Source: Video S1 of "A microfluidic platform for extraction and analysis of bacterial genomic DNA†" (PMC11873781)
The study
The authors build a PDMS/glass chip with on-chip valves to hold single bacterial spheroplasts (cells whose wall was digested with lysozyme), lyse them on the chip and study their chromosomal DNA without pipetting it.

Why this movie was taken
It is a test of the first, more conventional chip design, a 2D grid of microfluidic traps, made before the final linear array of side chambers. Three neighbouring traps appear to be in view. Cells in the traps are exposed to lysis conditions. The species is not stated for this movie: probably B. subtilis, possibly E. coli. The signal is shown in red on a white background (darker red is brighter); it is most likely Sytox Orange, a dye that intercalates into DNA, but this is not stated. The lysis solution, frame interval and scale are not given for this movie; many frames are duplicates.

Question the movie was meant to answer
What happens to cells held in this trap design, and to the size, shape and position of their DNA signal, during the on-chip lysis treatment?

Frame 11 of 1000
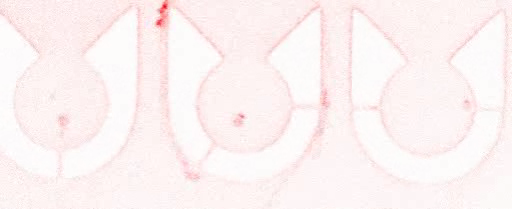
Each trap appears to hold bacterial DNA still packed into a compact body, one in the left and right traps and perhaps two in the middle. These are probably spheroplasts, cells stripped by lysozyme of the wall that resists turgor, so only a fragile membrane encloses the cytoplasm. In bacteria generally, a millimetre-scale chromosome fits inside a micrometre-scale cell through supercoiling, nucleoid-associated proteins and crowding by cytoplasmic macromolecules. Lysis removes the membrane and dilutes the crowders, so the DNA should swell into a larger, softer coil that flow can move or stretch. The experiment asks whether these chambers, open at the mouth and drained by narrow slits, keep that DNA in place as it is released.

At this point the dye, probably Sytox Orange bound to DNA, marks a small, fuzzy spot in each chamber, with no extended cloud or strand. The left spot sits above its drain and the right one near a side slit, as flow through the slits might place them; the middle one has two lobes, perhaps two nucleoids or two touching cells. Sytox dyes normally enter only through damaged membranes, so the staining could mean that these cells are already permeable; one frame cannot tell whether lysis has begun. Brighter clumps on the outer walls are probably stuck cells or DNA debris.

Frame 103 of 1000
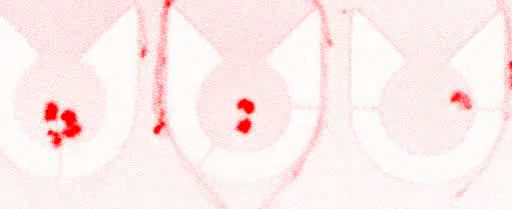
The trapped cells burst one after another: the left near frame 55, the middle near 83 and the right near 97. Each compact spot first spreads to more than twice its area while still faint, then brightens strongly within several frames. As it does, the fluid in that chamber and its mouth brightens too, about twofold in the left and middle traps, while the neighbouring channel hardly changes. The haze therefore probably comes from the cell, perhaps as stained RNA or other released contents, rather than from dye arriving with the flow. Spreading before strong staining also favours membrane rupture over dye merely seeping into an intact cell, although no membrane is marked. Saturation may exaggerate later size.

The left DNA elongates and becomes several lobes, and the middle pair separates; the lobes suggest several nucleoids or cells in those traps. A small fragment had already moved from the left spot to its drain before the burst. Afterwards DNA dips into that slit entrance, then draws back, the first sign that a slit can catch it.

Stained material thickened along the outer walls before the trapped cells responded, with tails trailing past the traps, as expected for DNA from cells lysed upstream and drawn out by flow.

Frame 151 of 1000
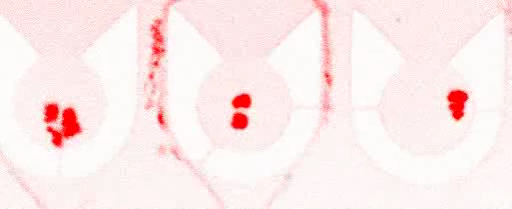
The right chamber has caught up with its neighbours. Its DNA body takes up much more dye, and the faint curved shape fills in, turns and becomes a stack of two or three lobes. This strengthens the case for several nucleoids or cells per trap, though one chromosome loosening unevenly could also look lobed. The middle pair grows by about a third in stained area and rounds up. It drifts a little within the chamber but keeps its spacing, so the two bodies may be linked by unseen DNA or just carried by the same slow flow. The left group rearranges its lobes and grows by about a seventh.

The faint haze thins in the left and middle chambers, and in the right one after a brief peak, as expected if small released molecules escape or bleach, while the DNA remains in compact bodies and no strand enters a slit. Residual membrane, bound proteins or DNA entanglement is probably holding the chromosomes together.

Outside, the stained strands shift, break into beads and re-form as material moves past. That fits wall-tethered DNA, probably tangled with cell debris, being pulled by faster flow than inside the traps.

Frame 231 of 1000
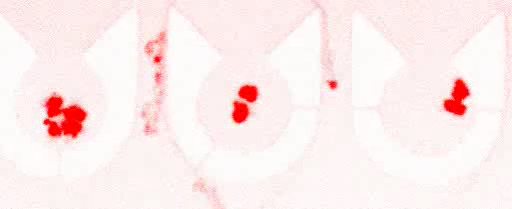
The trapped DNA keeps loosening slowly but stays held together. The left group's lobes swell and crowd into a four-lobed cluster, and the right stack turns and fills out into two larger joined bodies. The middle pair tilts while staying close, which favours a physical link, though slow circulation could also turn it. Its lower body pushes out a bulge and rounds up again more than once, so its outline can still deform, probably as a soft DNA coil or a weakened cell remnant. No chamber loses its DNA through a slit.

Outside, a DNA strand seems to lose its downstream hold. A bright bead appears at the end of the tail below the middle trap and moves steadily back along its wall to beside the trap, with the faint strand still leading upstream. This fits a broken or released strand recoiling by DNA's entropic elasticity, its free end coiling up. General flow reversal is less likely, because material in the other channel still trails downstream. There the tangle thins, probably through loss to flow, although bleaching could contribute.

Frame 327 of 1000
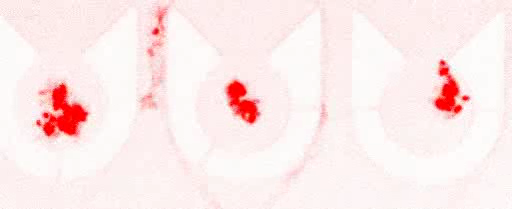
The trapped DNA is moving from smooth swelling to ragged unravelling. The left cluster first grows a frayed edge and sheds small satellite beads that stay beside it. The right body then breaks up its outline and sends a beaded extension toward the chamber mouth, with smaller beads on its slit side. The middle pair mostly turns and presses together, roughening only late. Chromosome loops are probably escaping as remaining membrane and DNA-binding proteins are lost; beads that stay nearby suggest linking DNA too thin to see. DNA-filled membrane blebs, or breaks from shear or light-excited dye, could look similar. Because the right extension points away from the slits, drainage is probably not pulling it; slow circulation may be.

Outside, the recoiling bead continues upstream out of view, and the left tangle later pulls back too. New faint strands still trail downstream of the middle trap, so flow reversal remains unlikely. The chambers retain most of their DNA, though the right one may now lose some through its mouth.

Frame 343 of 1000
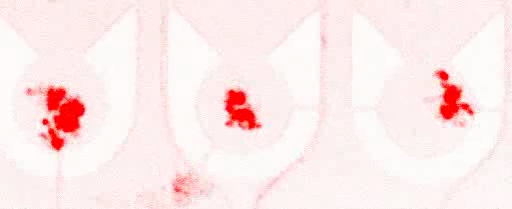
The DNA tangle beside the middle trap loses its upstream hold. It hangs along the wall for most of the interval, then abruptly appears below the traps as a loose, rounded cloud and drifts on. A broken strand or failed wall attachment would explain this: once untethered, a DNA coil is no longer stretched by the flow and relaxes while being carried. The downstream direction also argues against lasting flow reversal.

The trapped DNA keeps unravelling without leaving. The left cluster extends its lower lobe toward the drain, the middle pair frays at its lower body, and the right body forms a beaded arm toward the side slit. These late shifts coincide roughly with the tangle's release, so a brief flow increase may have helped, though simple loosening could suffice. A faint line deepens at the left drain, possibly a DNA thread, but the slit's own outline could look similar. The right mouth-side extension stays attached and draws back slightly, weakening my suggestion of loss there.

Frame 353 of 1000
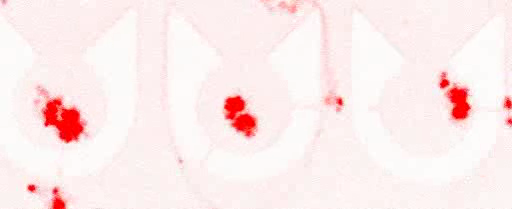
The trap slits are now a route for DNA loss. The left chamber's lower lobe is drawn into the drain as a taut strand and leaves the cluster, while the right body's arm threads through the side slit. Once each extension has gone, the DNA left behind closes up into a more compact mass, as expected of a coil freed from tension. The middle pair merely draws in its frayed edge and rounds up.

Dense beads then appear outside both leaking slits. They are probably the extruded DNA recoiling, though upstream debris could look similar near the right trap. They move back toward the slit exits while a newly snagged strand beside the middle trap also shortens upstream. A brief flow surge, then slackening or slight reversal, would explain this shared motion; unseen DNA threads may also tether the beads.

This supports the faint line at the left drain having been a DNA thread, and my doubt about drainage pulling on the right body now looks wrong for its slit-side arm.

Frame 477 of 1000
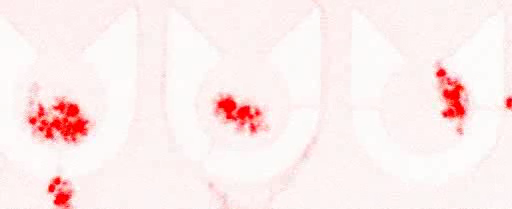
The trapped chromosomes are opening from solid lobes into loose, beaded networks. The left cluster changes most: gaps appear first on its far side from the drain's leaked strand, then throughout, as it widens into many small beads joined by fainter material. The middle pair turns granular later, and the right body lengthens, keeping its mouth-side arm and gaining a small bead at its other end. Loops are probably swelling as bound proteins are lost, leaving beads where DNA stays condensed; light-induced breaks could also loosen it.

The DNA extruded below the left drain moves out of view, then returns and climbs toward the slit exit, with a faint line in the drain. The right bead stays at its exit. This favours threads through the slits, so my statement that the left lobe left its cluster was probably too strong. The strand beside the middle trap also extends briefly, then recoils upstream out of view. Slackening flow would explain both retractions, but new strands trailing below that trap argue against sustained reversal.

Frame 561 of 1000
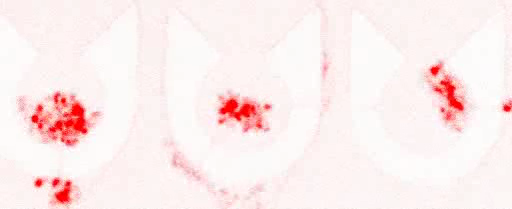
The chromosomes keep loosening from within while spreading only about a tenth in radius or less, so gaps open between beads faster than the whole coil grows. The left cluster's interior thins until many small beads surround fainter material, with its densest part remaining on one side. The middle pair, the slowest to open, keeps its two dense cores while a fringe of small beads grows around them, mostly on the side-slit side. The right body thins into a slanting, beaded band. Further loss of bound protein probably frees more DNA between condensed spots, though bleaching or light-induced breaks could also thin the signal.

The DNA extruded below the left drain opens into a row of separate beads too, so the beading does not depend on confinement in the chamber. It and the right bead stay at their slit exits, while faint strands creep upstream along both walls of the middle trap. Exit DNA is therefore probably anchored by threads. The strands' shared retreat makes slackened or gently reversed flow likelier than I allowed earlier, although elastic recoil could contribute.

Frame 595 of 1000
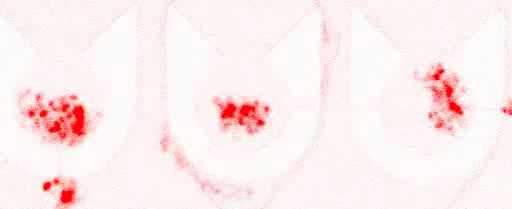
The chromosomes keep loosening, but unevenly: dense cores persist while their edges spread into fainter, beaded material. The left cluster spreads toward its far side, its densest part staying opposite, and the right band widens as its mouth end frays. Compact regions probably still hold bound protein or tangled DNA, while freed loops swell around them.

The middle trap still shows two dense cores side by side, with small beads shifting around them. The cores stay close without merging, consistent with two linked nucleoids, or one chromosome with two condensed regions.

The DNA outside the left drain keeps regrouping its beads, and the right bead stays near its slit, so both are probably still tethered. The strands along both walls of the middle trap creep upstream slowly and steadily. This favours slack or gently reversed flow over a sudden snap-back, though slow elastic recoil remains possible.

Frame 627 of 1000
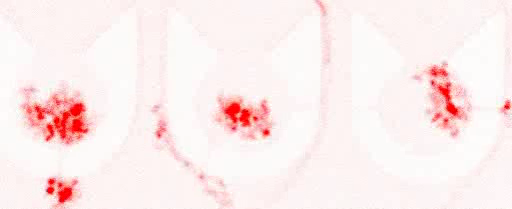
The middle trap's DNA is now loosening unevenly. One of its two dense cores stays compact, while the other narrows and sheds smaller beads but remains recognisable; one bead strays toward the side slit, then is no longer distinct. The two cores probably differ in how much bound protein or entanglement still holds them. The left cluster puffs outward a little, mainly toward the chamber mouth. Its dense side repeatedly divides and rejoins, as expected of condensed spots shifting on flexible, linked loops. The right band only reshuffles its beads, and no chamber clearly loses more DNA.

The extruded DNA also rearranges at both slit exits without leaving, so anchoring by threads remains likely.

Along the middle trap's walls, the strands keep creeping upstream. The one on the side facing the left trap advances its upstream end while its lower end swings away from the trap base without shortening. That weakens simple elastic recoil and favours carriage by slow or gently reversed flow, although DNA out of view could be pulling the strand.

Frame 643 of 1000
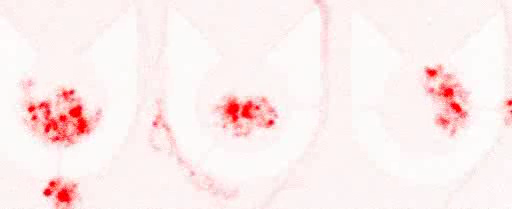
The chromosomes keep opening slowly as linked networks, with no clear new loss through the slits. In the left cluster, mouth-side beads move outward and gaps widen between condensed spots, while the dense side splits and rejoins but never disperses. Faint tufts reach past its edges, probably loops too dilute to stain strongly. The right band resolves into a chain of beads with a denser spot at its mouth end; local regrouping of DNA, rather than net compaction, could produce this.

In the middle trap, the two cores stay together while a bead on the side-slit side moves out and draws back, as expected if thin DNA links it to the rest.

The extruded DNA below the left drain stays put, in line with the faint thread still in the slit. Outside the middle trap, the strand facing the left trap nearly stops creeping upstream. Its lower end swings back toward the base and a loose loop forms near its upper end. Such slack suggests weak flow and little tension, which argues against DNA out of view pulling it.

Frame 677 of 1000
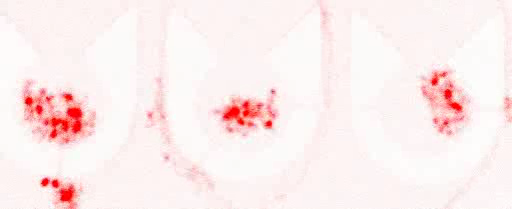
The chromosomes stay linked while their condensed spots keep rearranging, and loosening has reached the more compact regions. In the middle trap, the core nearer the side slit thins and at times splits into smaller beads while the other stays dense. A small bead wavers beyond the edge nearest the mouth, sometimes indistinct, and at the end stands out on a faint stalk, direct support for satellite beads being held by thin DNA. This is probably a loop swelling outward, and it points away from the slit line, so drainage is unlikely to be pulling it. The right band draws in its mouth-end spot and broadens into a shorter, looser body, as a coil under little tension would. The left cluster's dense side parts and rejoins without net spreading.

Below the left drain, two beads separate from the main extruded body and then hold their spacing, so that DNA is also opening while probably still anchored.

The strand facing the left trap resumes its slow upstream creep at both ends, so its near-stop was only a pause. With its loop closing and reopening, weak reversed flow remains likelier than strong pulling.

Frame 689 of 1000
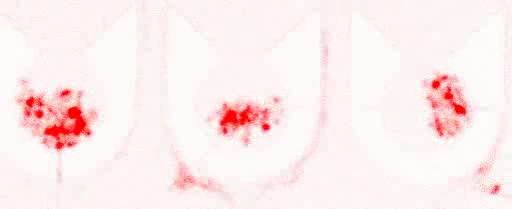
Downstream flow seems to return abruptly at the end of the interval, putting the leaked DNA under tension again. Until then the chromosomes only regroup their condensed spots. Then the extruded DNA below the left drain leaves the view downstream, the thread in the drain becomes straight and distinct, and the left cluster's lower side draws toward the slit, with a bead at its entrance. This is strong evidence that the thread is DNA joining the chamber to the leaked mass. Whether that mass is stretched away or has broken off cannot be seen.

Outside, the strand facing the left trap is swept down its wall and gathers in a clump at the base, the opposite strand's upper end shifts downstream, and the right bead leaves its slit exit for a lower position. This shared movement fits a flow surge better than separate breaks, ending the slack or reversed flow inferred earlier. The right bead's anchor has stretched or failed. The middle and right chromosomes barely respond, so the chambers still shelter most of their DNA.

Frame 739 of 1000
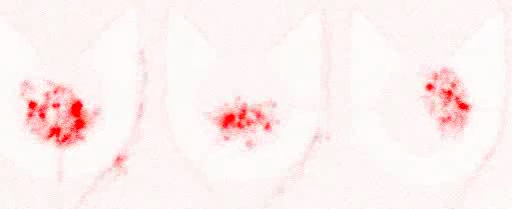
The flow surge now reaches the DNA inside all three chambers, and once it eases the chromosomes spring back. Early on, the left cluster's dense base packs against its drain. The right body is pulled to a point that runs on as a thread into its side slit. The middle body, lagging slightly, tilts and sends a tail into its lower slit, facing the left trap, with a small bead at the outer exit; this is its first clear entry into a slit. By the next views the tail and thread have withdrawn, leaving rounded, beaded masses. Such quick recovery suggests linked, elastic networks under brief drag. The trap seems to hold DNA against weak flow but not against a surge.

The DNA leaked from the left drain has probably snapped: only a small bead returns to the exit, then fades as the thread weakens. The bead beside the right trap does not return. The left cluster opens again, its dense spots now surrounding a thinner centre.

Outside, the surge clears the clump below the middle trap and brings a new strand that snags along the left trap's wall. Its tail trails downstream and its bead slides slowly along the wall, as a loosely held strand in weaker forward flow would.

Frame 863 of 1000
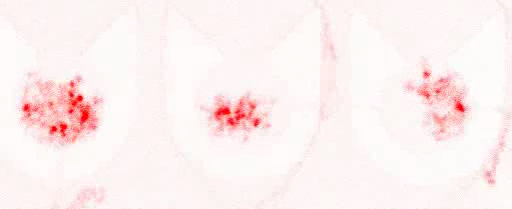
The chromosomes keep opening while linked, as forward flow fades. In the left cluster, the dense side breaks into a chain of smaller spots and the opposite side thins to a diffuse network, with little overall spreading. More condensed DNA is probably being freed as bound protein is lost, though bleaching or light-induced breaks could contribute. The right band bends and frays toward the chamber mouth, yet its dense spot by the side slit hardly moves, so DNA caught at the slit may anchor it. The middle chromosome mainly reshuffles its beads, and no chamber clearly loses more DNA as the thread in the left drain fades.

Outside, the strand on the left trap's wall keeps sliding downstream, then stalls below the trap as a loose cloud. Later, the tail beside the right trap draws back upstream, its end gathering into a bead, and the strand beside the middle trap also retreats. Their shared timing suggests slackening or slightly reversed flow, although elastic recoil could drive the shortening.

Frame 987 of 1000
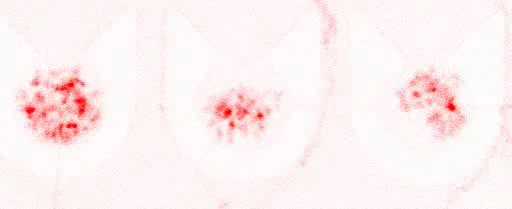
The chromosomes stay in their chambers as looser, linked networks, with dense spots now scattered rather than crowded together. The left cluster's dense side spreads out and its mouth side rounds up, giving a nearly circular mesh of beads and gaps. The middle chromosome loses its packed core: its beads move apart, regroup briefly, then separate again. Freed loops swelling between regions still condensed by protein or tangling would explain both.

The right chromosome swings a beaded arm toward the chamber side opposite the slit, then draws it into a broad, fainter lobe. Its slit-side spot moves far less than the arm, but it creeps away from the slit by nearly a tenth of the chamber's width. A rigid hold at the slit is therefore unlikely; a lengthening thread, or simply a compact and slow part of the coil, would fit better.

Outside, the loose cloud below the left trap drifts out downstream while the middle trap's strand, on the side facing the right trap, shortens upstream from its lower end. Opposite motions make general flow reversal less likely than I suggested; elastic recoil in weak forward flow fits better, unless flow differs between channels.

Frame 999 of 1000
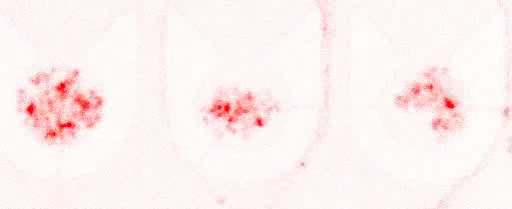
The chromosomes finish the movie as open, linked networks that have loosened but not dispersed. In the left cluster, the dense spots keep roughly the same places around the rim while the material between them becomes more diffuse, and a mouth-side arm stands out as gaps open beside it. These spots are probably still held by bound protein or entanglement, with freed loops between them. The middle chromosome mostly reshuffles its beads.

The right chromosome bends around its slit-side spot, nearly motionless over this short stretch: its mouth-side arm swings away from the slit and its lower lobe narrows. With the spot's earlier inward creep, this shows a slow, compact region but cannot prove an anchor. Faint stained material comes and goes at that slit's outer exit, as it did before this interval, and is more likely part of the debris along the wall than newly threaded DNA.

Beside the middle trap, the strand's upstream clump thins into a fine beaded line, probably drawn out or partly lost in weak forward flow. Overall, the traps retain most of the DNA, but their slits catch and leak it, so its shape also reflects flow.

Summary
Wall-less bacterial cells, probably spheroplasts, burst one by one inside the traps, and their chromosomes then unpack. Times are frame numbers, because the real interval is unknown. At 11, each trap holds small, faint DNA. Near 55 (left), 83 (middle) and 97 (right), each spot spreads, then brightens, as haze fills that chamber. By 327 the left and right bodies fray and extend beads. At 343–353, DNA is drawn through the left drain and the right side slit, costing each of those chambers roughly a seventh of its stained signal; some collects outside, probably still tethered by threads. From 477 to 677 the solid lobes open into networks of dense spots joined by fainter material, probably as bound protein is lost and loops swell; bleaching or light-induced breaks could contribute. At 689–697 a flow surge carries leaked DNA away and pulls all three chromosomes into their slits, including the middle one; they then spring back. By 999 they are looser and fainter but still linked, with most of the DNA apparently in its chambers.

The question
The movie answers this partly. The stained DNA grows from compact spots (11) to lobed masses (327), then beaded networks (595, 999) that widen without filling the chambers. The traps hold most of it, but the slits catch and leak DNA (briefly at 67–81, then 343–353 and 691–697), and flow reshapes it, so shape and position do not report lysis alone. Lysis is inferred: no membrane is marked, but spreading before strong staining and haze confined to each trap favour rupture over dye entry alone. What makes the haze is unknown, and in the paper's side-chamber movie DNA brightens with little such jump. Saturation exaggerates early size. The number of cells or chromosomes per trap, the real rates and the exact DNA loss also remain unknown.

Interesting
1. Dense spots persist within the opened DNA (477–999). They could be regions held by residual protein or tangling; I am moderately sure of condensed regions, less of the cause. Adding proteinase, high salt or a topoisomerase, and labelling a nucleoid-associated protein, would separate these causes.

2. The chromosomes spring back after the surge (within about ten frames, 689–699), and a bead stands out on a faint stalk (677). This suggests a continuous, elastic network; I am fairly sure of the linkage. Calibrated flow pulses, with and without a restriction enzyme, would test whether recovery needs intact DNA. Dimmer light with an oxygen scavenger would test for light-induced breaks.

3. The right chromosome bends around a slow slit-side spot that the surge had pulled toward the slit (691–697). The spot stays put until about 863, then creeps inward by nearly a tenth of the chamber's width. Threaded DNA may have held it for a time, but I am unsure; sticking to PDMS or a compact, slow region could look the same. Slit-free chambers, passivated walls and gentle reverse flow would distinguish them.

